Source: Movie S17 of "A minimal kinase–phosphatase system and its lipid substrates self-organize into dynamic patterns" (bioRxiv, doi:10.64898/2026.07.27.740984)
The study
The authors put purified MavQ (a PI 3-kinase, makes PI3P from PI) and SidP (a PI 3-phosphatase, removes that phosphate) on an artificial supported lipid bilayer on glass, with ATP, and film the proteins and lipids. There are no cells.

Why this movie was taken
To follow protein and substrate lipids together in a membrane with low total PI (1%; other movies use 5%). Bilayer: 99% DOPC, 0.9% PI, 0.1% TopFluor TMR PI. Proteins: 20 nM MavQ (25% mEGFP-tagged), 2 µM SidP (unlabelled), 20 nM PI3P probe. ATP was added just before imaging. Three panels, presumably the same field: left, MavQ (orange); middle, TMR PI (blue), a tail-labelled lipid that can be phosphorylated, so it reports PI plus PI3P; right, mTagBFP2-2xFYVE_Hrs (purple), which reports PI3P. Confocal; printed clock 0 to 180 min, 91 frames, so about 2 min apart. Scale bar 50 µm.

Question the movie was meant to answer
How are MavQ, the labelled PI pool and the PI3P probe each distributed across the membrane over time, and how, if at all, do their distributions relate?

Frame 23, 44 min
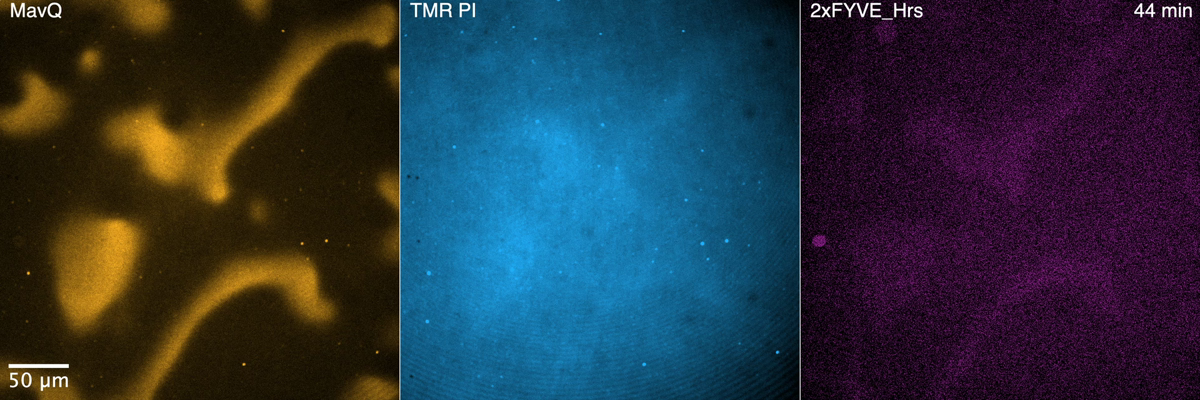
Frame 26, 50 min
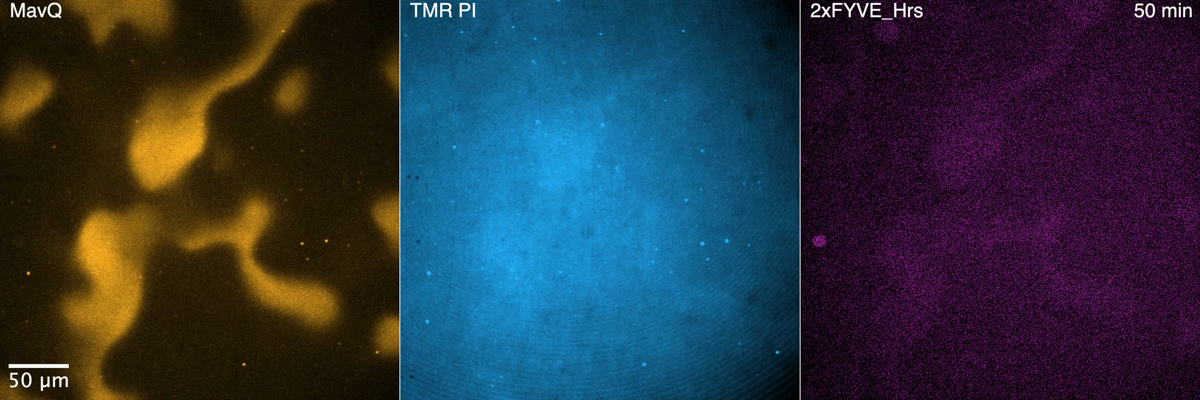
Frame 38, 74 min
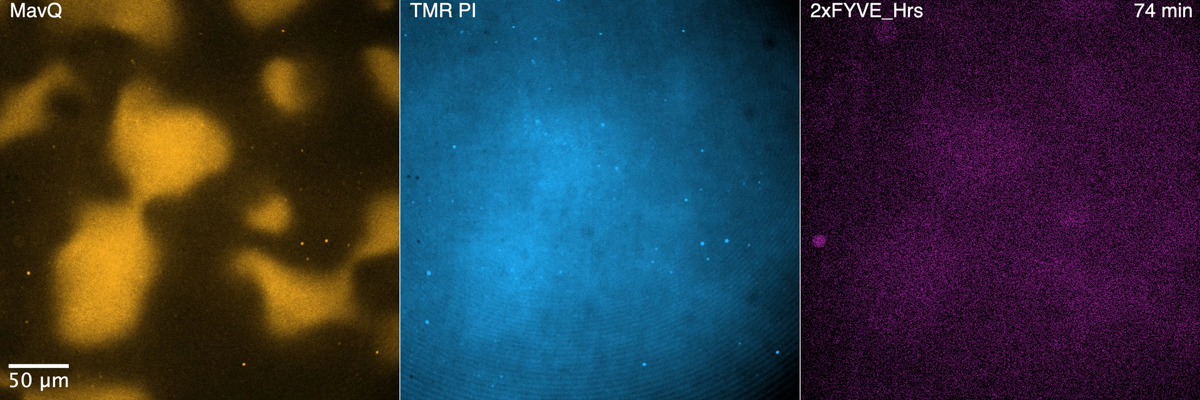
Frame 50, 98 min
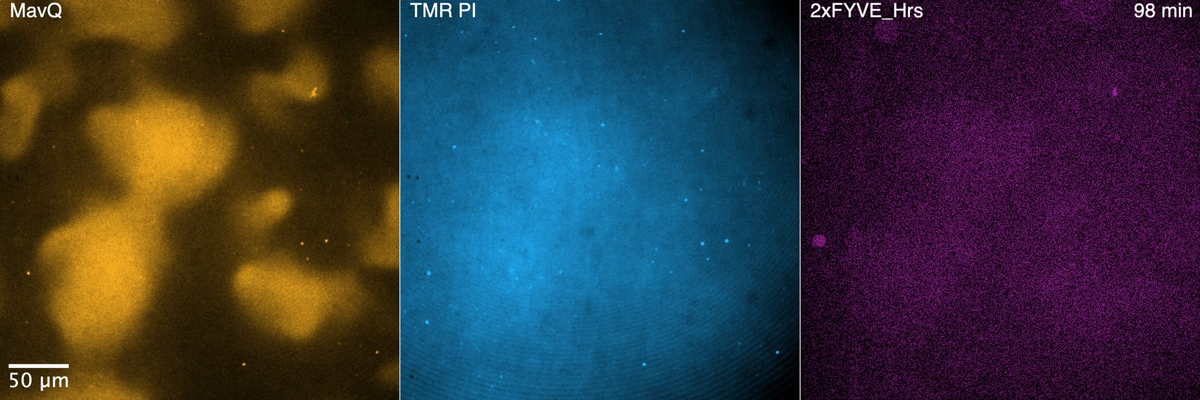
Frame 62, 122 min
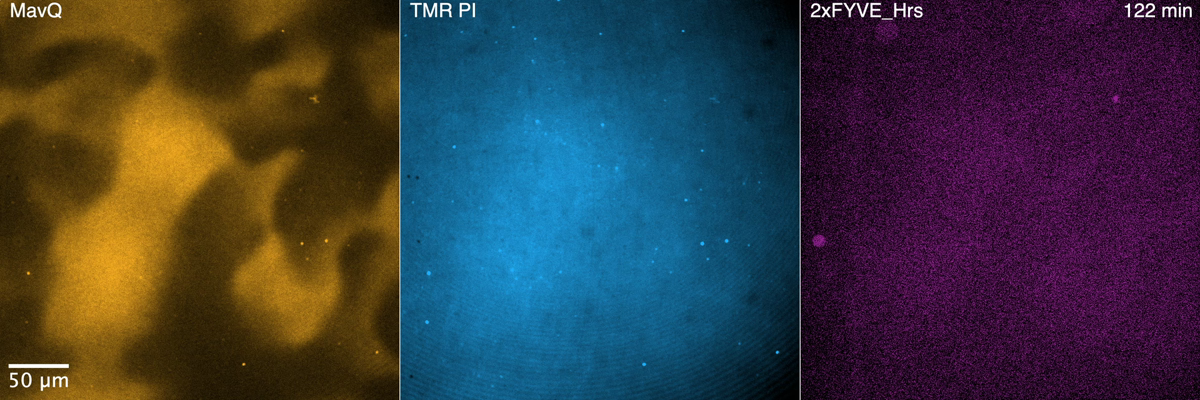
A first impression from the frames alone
Filled cores coexist with oscillating margins on one continuous membrane. From about 62 min the two large domains stay MavQ-filled while their margins and smaller neighbours extend and clear about every 8 min. Earlier, comparable patches hollowed from the centre (24-28 min) or were cut in from the side (38 and 50 min). The membrane therefore acquires regions that resist removal beside regions that still oscillate, although both share the same solution. TMR PI enrichment peaks in this phase, so accumulated substrate could locally switch the kinetics from excitable to locked on. That causal link is inference.

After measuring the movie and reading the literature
Stable enzyme patches with restless edges
On one artificial membrane, patches of a bacterial lipid kinase stay filled while their edges swell and shrink about every eight minutes, and the films give no good evidence that a local build-up of substrate lipid is what makes them stay.

The tests that would settle cause (FRAP of core against margin, imaging of SidP, a local change in PI, repeats) cannot be run on these files. What follows is one field of one movie, compared with single fields of five others.

MavQ makes PI3P and is drawn to it; SidP removes it. At 1% PI, travelling patches fill and clear. The first reader saw two patches stay filled while their edges cycled, and proposed that accumulated PI switches the kinetics locally.

The observation holds. In frames 31-62 the two cores vary by 1-2%, and sampled margins and neighbours by 9-27%, with a period near 8 min. Cores are not clipped, and two equally lit sites stay dark. The state begins earlier than stated: the two core centres were last empty at frames 14-16, about half an hour before 62 min, and filled area then spreads until the field is covered.

The proposed cause is not supported. In the three largest of eight cores, TMR PI had not reached half its later level before locking; in the other five it had, but in waves that then cleared. MavQ predicts which sites lock better than TMR PI does, and once MavQ is allowed for, TMR PI adds little overall (AUC 0.56 late, 0.39 early). Against me, it still adds something in three of eight domains late (0.69-0.72), including the upper core. Across movies, S16 reaches 9-13% enrichment with no persistent core, and S13 has persistent cores with TMR PI slightly excluded. Enrichment therefore looks neither sufficient nor necessary, on one movie each. A supporting role remains open: margins show no lag between the two signals at 2-min sampling, and a 0.1% tracer may not report all PI.

The phenomenon is largely in the paper. It reports waves condensing into quasi-stationary patterns, spots with wavy, rotating edges at 1% PI, and a simulation with a filled region, fluctuating rim and moving patches, in a model that already ties binding to local lipid. Similar quasi-stationary patterns form in the dark at 5% PI. This movie appears only as one early panel set. Coexisting moving and stationary patterns are also known in MinDE.

Persistent cores recur in three of five other movies. The contrast between S17 and S16, which differ on paper only in the PI3P probe, is unreported as far as I found; S7 and S19 form cores without the probe, so it is not required, and run-to-run variation may suffice. I rate the finding ordinary for this system.

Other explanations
(a) Local PI accumulation is the trigger that locks a site (about 15%; a supporting role in persistence or growth, about 40%).
For: TMR PI is 14-21% enriched in established cores. In 5 of 8 cores it exceeded half its later plateau in an earlier wave before locking. Before switching on in frames 21-31, TMR PI predicts locking (AUC 0.84), and with MavQ history regressed out still does in 3 of 8 domains (0.69-0.72, including the upper core).
Against: those earlier rises went away again when the wave cleared. In the 3 largest cores, including both in the finding, TMR PI never reached half-plateau before locking. MavQ predicts better (AUC 0.89; 0.81 vs 0.66 earlier). With MavQ regressed out, TMR PI falls to 0.56 (late) and 0.39 (early), and is at or below chance in 4 of 8 domains late and 3 of 4 early. S16 reaches +9 to +13% with 0 always-on area, more than the S17 cores had while locking (+2 to +8%, frames 15-21); S13 has persistent cores where TMR PI is about -1 to -5% from frame 31 on. Each is one movie.
(b) The PI3P probe shields PI3P from SidP (about 10%). For: S17 locks and S16 does not, and the stated mixes differ only in the probe. Against: S19 and S7 lock without it. Run-to-run variation fits as well.
(c) Saturation, illumination or phototoxicity (about 3%): no clipping, equally lit dark sites, similar quasi-stationary patterns after 180 min in the dark (Fig. S2F; at 5% PI).
(d) mEGFP bleed-through makes the TMR signal (about 3%): TMR falls under MavQ in S13 and in most S18 frames.
(e) Fixed membrane defect (about 5%): not excluded, though the core sites cleared during earlier waves.

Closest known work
PMC13483921 (the source paper, opened by DOI): nearest. Same system; spots with wavy, rotating edges and a model with the same coexistence. Left as new: only the core/margin measurement and the failed substrate test.
PMC8155659 (opened): MinDE on flat bilayers, moving and stationary patterns coexisting or switching in one field. Same kind of coexistence; no substrate lipid and no steady core with cycling margin described.
Abstracts only: PMC13637610 (localised oscillation on a Turing branch, networks), PMC7279886 (Rab5 domains), PMC9470164 and PMC8617498 (PIP5K feedback, membrane-size-dependent kinetics).
Not opened: Raßhofer et al. 2025 on capillary waves in conserved active emulsions, likely the nearest theory, and the 2019 PNAS kinase-phosphatase paper, both cited by the source.

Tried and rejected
My first statement that TMR PI is only +1% on the last unlocked frame and so 'follows' locking is withdrawn as general proof: that frame is chosen for low MavQ, TMR PI tracks MavQ, the baseline (frames 6-8) overlapped the first wave, and TMR PI was +3 to +4% two to three frames earlier. Redone with frames 4-5 as baseline and counted per core: 3 of 8 cores locked before half-plateau enrichment, 5 of 8 had reached it transiently. The half-plateau times in a check were searched only from the last-off frame, so they are not used as evidence of order. Pixels within a domain are not independent; domain counts are given. Saturation, shading and bleed-through checked and rejected. Coherent rotation of the big cores not found. Needed but impossible here: FRAP, labelled SidP, local PI perturbation, repeats of S16 and S17.

